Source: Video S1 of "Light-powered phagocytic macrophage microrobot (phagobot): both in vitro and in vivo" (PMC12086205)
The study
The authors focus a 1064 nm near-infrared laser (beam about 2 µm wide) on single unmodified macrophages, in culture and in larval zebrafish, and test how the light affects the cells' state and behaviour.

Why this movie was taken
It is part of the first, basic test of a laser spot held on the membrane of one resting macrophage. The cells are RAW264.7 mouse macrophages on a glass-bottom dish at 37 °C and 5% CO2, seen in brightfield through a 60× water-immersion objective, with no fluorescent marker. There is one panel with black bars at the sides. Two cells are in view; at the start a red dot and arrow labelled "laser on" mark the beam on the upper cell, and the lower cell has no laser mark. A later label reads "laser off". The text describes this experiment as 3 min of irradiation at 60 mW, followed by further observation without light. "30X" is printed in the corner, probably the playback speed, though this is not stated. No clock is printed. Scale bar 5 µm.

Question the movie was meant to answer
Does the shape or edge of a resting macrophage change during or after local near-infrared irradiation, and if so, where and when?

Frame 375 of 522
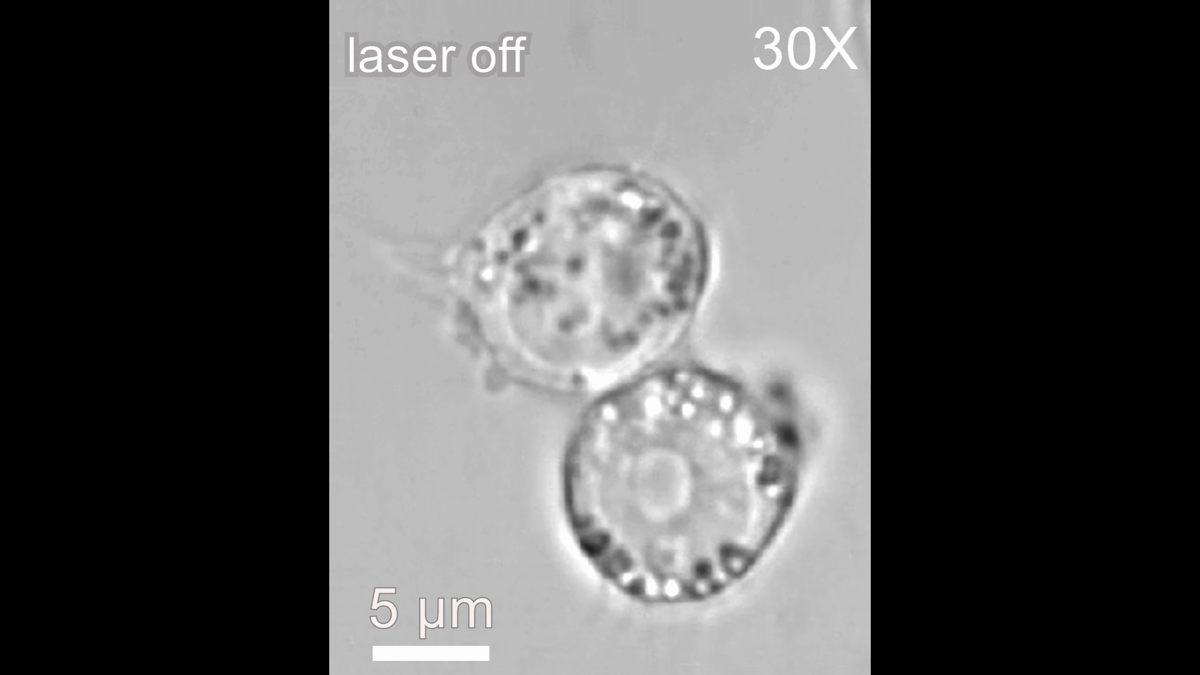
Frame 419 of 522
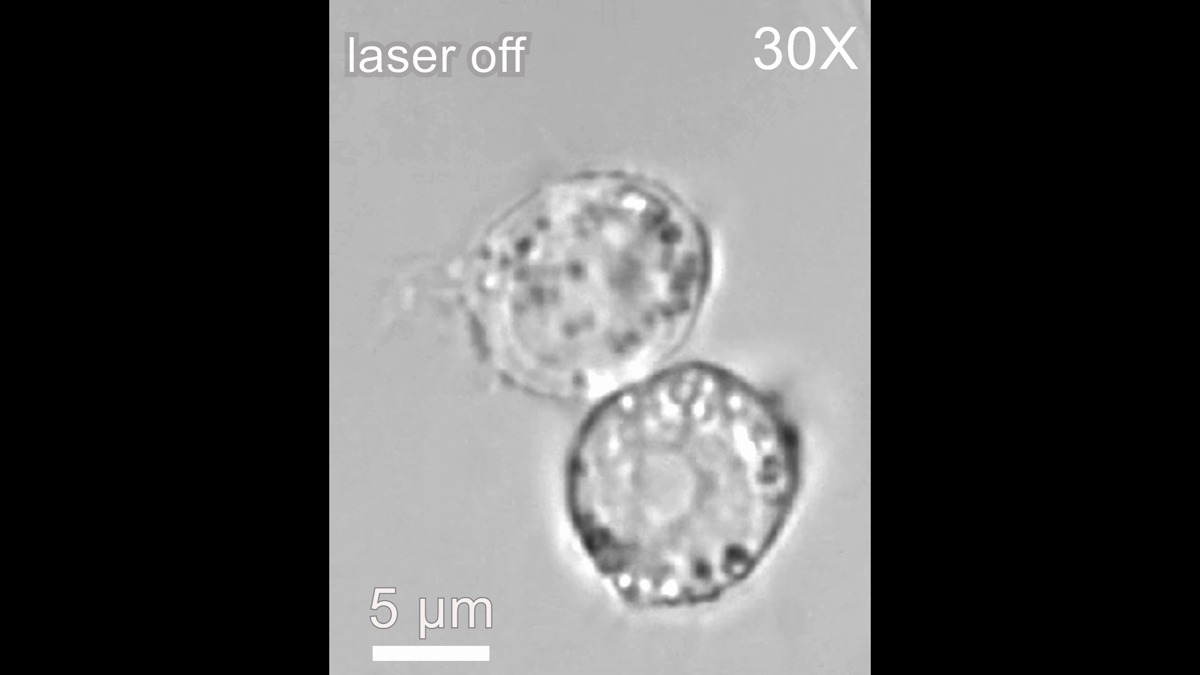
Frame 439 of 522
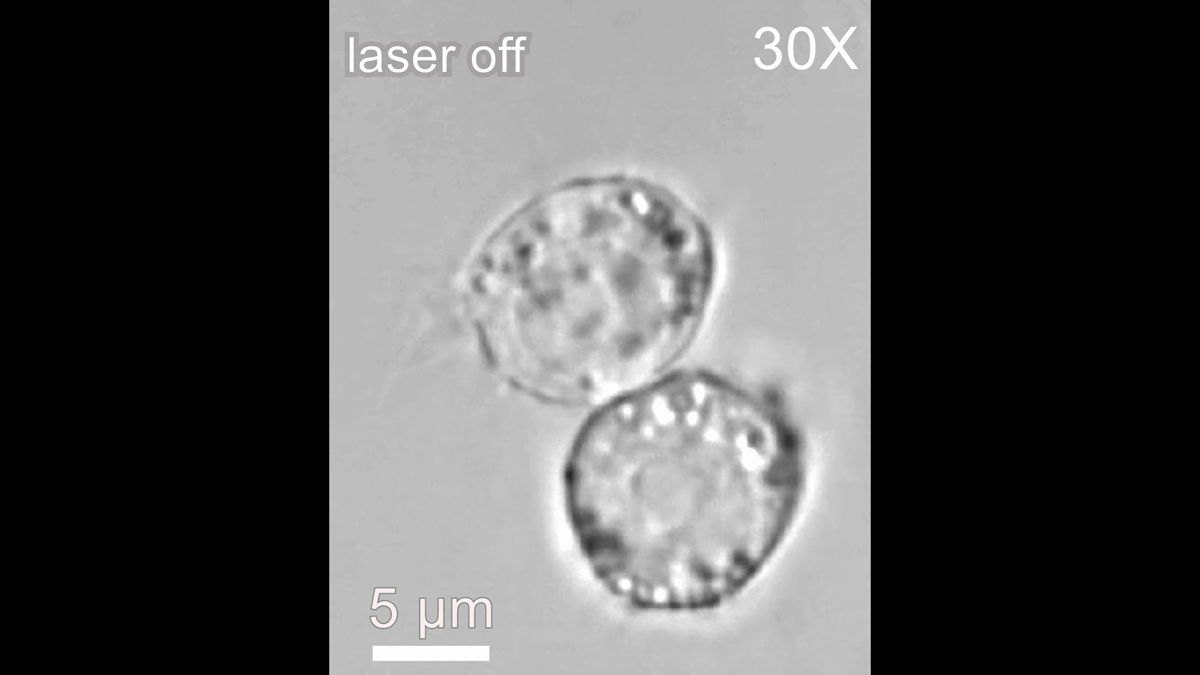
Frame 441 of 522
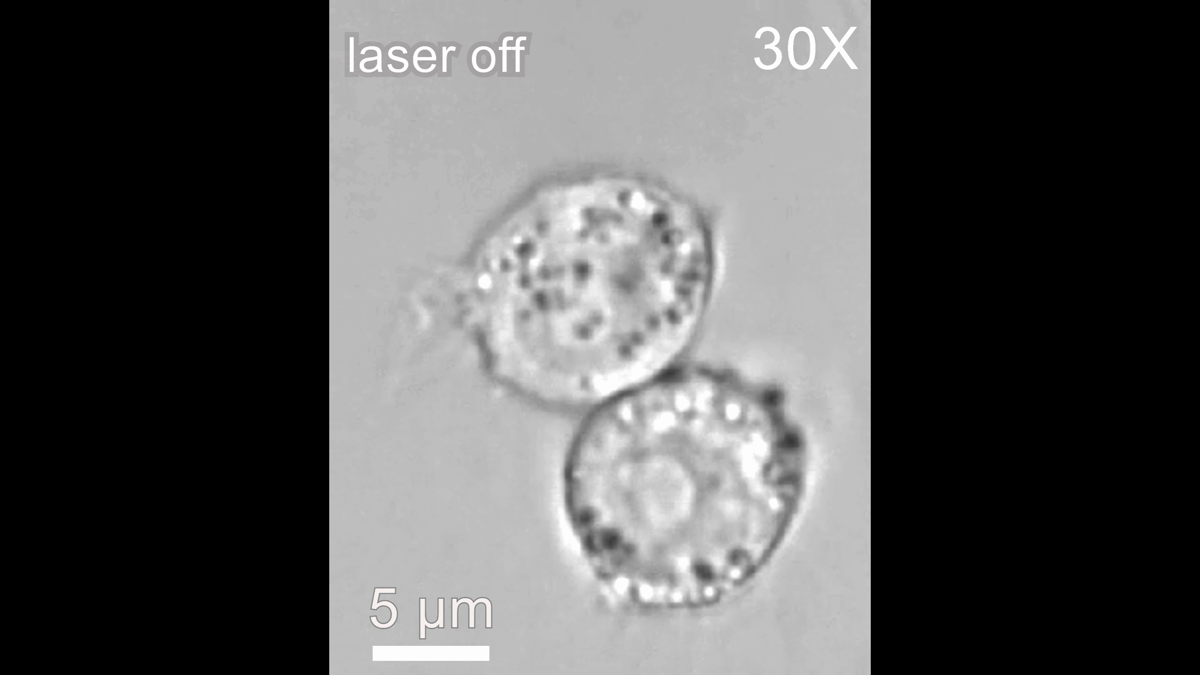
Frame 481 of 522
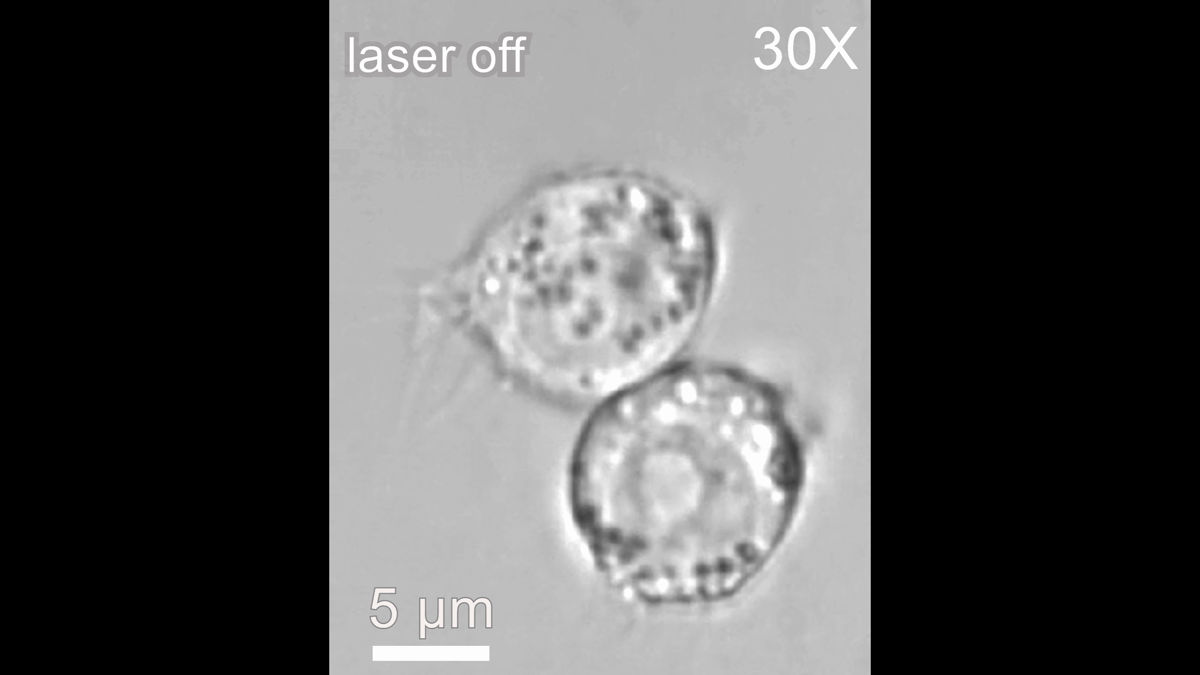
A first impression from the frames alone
Contact peak relaxes, strand kinks and the neighbour's far pole flattens in the same interval. Seen: near 382-407 the neighbour's margin is drawn into a tent-like peak at the edge of the contact, and by 419-439 the peak is lower and rounder. In the same interval the irradiated cell's long strand kinks and swings from slanting away from the neighbour to slanting toward the neighbour's side, and the neighbour's opposite pole becomes an angular, flat facet. Notes treat these separately. Inference: one mechanical event, such as slip or release of a cell-cell adhesion or a contraction in the pair, could link all three. Focus also changes later, so coincidence is possible.

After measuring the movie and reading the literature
Strand, contact peak and flat pole: separate changes
In the one pair of touching macrophages filmed, three shape changes overlap in time, but the strand was swinging well before and the flat pole was longest well after, so a single mechanical release is not shown, although it is not excluded.

What is missing comes first. There is one touching pair, with no force, adhesion or clock data, and no reliable marker of the dish was found. The cause of these changes is therefore untested.

Two macrophages touch; the upper one was irradiated earlier. The first reader proposed that a peak at the contact, a strand on the irradiated cell and a flat far pole on the neighbour changed together as one event.

All three can be seen. The neighbour's edge is drawn up by about 14 px (0.6 um) beside the contact from frame ~377 to 406, then drops in stages until ~438. A bend appears in the strand at ~396-400, and its outer part swings toward the neighbour's side. Corners of a flat facet appear on the lower edge at ~415-419.

Their timing does not show one event. The strand was already swinging: 247 degrees at 294, 228 at 330, 213 at 372. It speeds up near 396, before the peak falls at 406-410, and goes on to ~468. Its signal is faint from 414, so following one strand is inferred. The facet is 52-53 px at 426-438, against 55 px for the same edge at 360-372, and longest (88 px) at 456, after a jump.

At 412-424 both cells also shift down and right: about 4 and 3 px for the upper cell, 6 and 3 px for the neighbour. That gives nearly all of the 6.5 px movement of the neighbour's bottom edge. Whether the stage or the pair moved is unknown.

Some measurements favour the first reader. Peak drop, fastest swing and first corners fall within ~20 frames. The straight edge grows slightly across that window. The neighbour moves 2 px further away than the upper cell, as a release would give, although the difference is only ~0.5 px over 404-424. Sharpness shows no step, which speaks against a large refocus.

Single parts occur elsewhere. The neighbour had a peaked top and opposite bleb at 186-200, when the cells seemed not yet joined. In S2, 1 of 1 isolated unmarked cell shows corners (by eye). This meets the facet half of the reader's refuting condition; bent strands elsewhere are laser-steered, so the kink half is untested. Sweeping and bending filopodia are known (PMC8960877).

The paper's Fig. 1b shows this pair and 1c counts pseudopods, but neither peak nor facet was found in what I read. I judge separate motions with a shared shift most likely (~65%). A link between peak loss and far-pole corners alone remains possible (~10%).

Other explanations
1. Release or slip at the contact linking all three (~12%). For: ~20-frame overlap; 2 px extra downward motion of the neighbour. Against: strand speeds up before the peak falls; cells still touch; facet longest later. 
2. Stage shift or refocus gives most of the 412-424 change (~35%, can add to the best explanation). For: nearly parallel shift; nucleolus match falls 0.95 to 0.73 between 412 and 430. Against: shifts unequal; no sharpness step; peak and bend start earlier. Undecided: background patches that match do not move even across the 438-440 jump and may be fixed pattern.
3. The pair is pulled as a unit by substrate attachments (~12%). For: both move together; faint radial streaks under the facet. Against: no force data; strand points left while the pair moves down-right. 
4. Delayed laser effect on the neighbour (~3%). Against: unmarked cell, changed shape earlier; laser off; no unirradiated pair to compare. 
Rivals overlap, so figures need not sum to 100.

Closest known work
PMC8960877 (opened, passages), nearest: filopodia of several cell types sweep, rotate, bend, buckle and coil over minutes by twist of the actin core; it cites sweeping macrophage filopodia. Same: a strand swinging about its base and bending. Differs: labelled actin, no laser-activated pair, no contact peak or facet. Left as new: only the near-coincidence of peak drop and far-pole corners in one pair, cause untested.
PMC4398973 (not opened, abstract opening only): colliding Drosophila hemocytes engage an inter-cellular adhesion before repulsion. Same: force through a contact. Differs: these cells stay touching.
PMC12086205 (source, opened as passages): pseudopods and laser-steered rotation; here the laser is off.

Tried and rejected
Circle-fit peak height after 420: locks onto the right-edge blob. Bottom mean curvature: tracker jumps at 440-442 and 455-460. Straight-run length: noisy; registers the visible facet at 456 (88 px) but is not sensitive to a few px. Background registration for stage drift: unreliable or fixed pattern. Arc at 70 px follows another strand after ~414. Corner feature at top right as a drift marker: match too weak (0.2-0.4). Conversion to minutes: no clock. A check loaded the frames but its difference measure ran out of memory and was redone in a check, and the end of a check's list was cut off and redone in a check. S2 facets as a measured control: only viewed, so the claim is by eye.

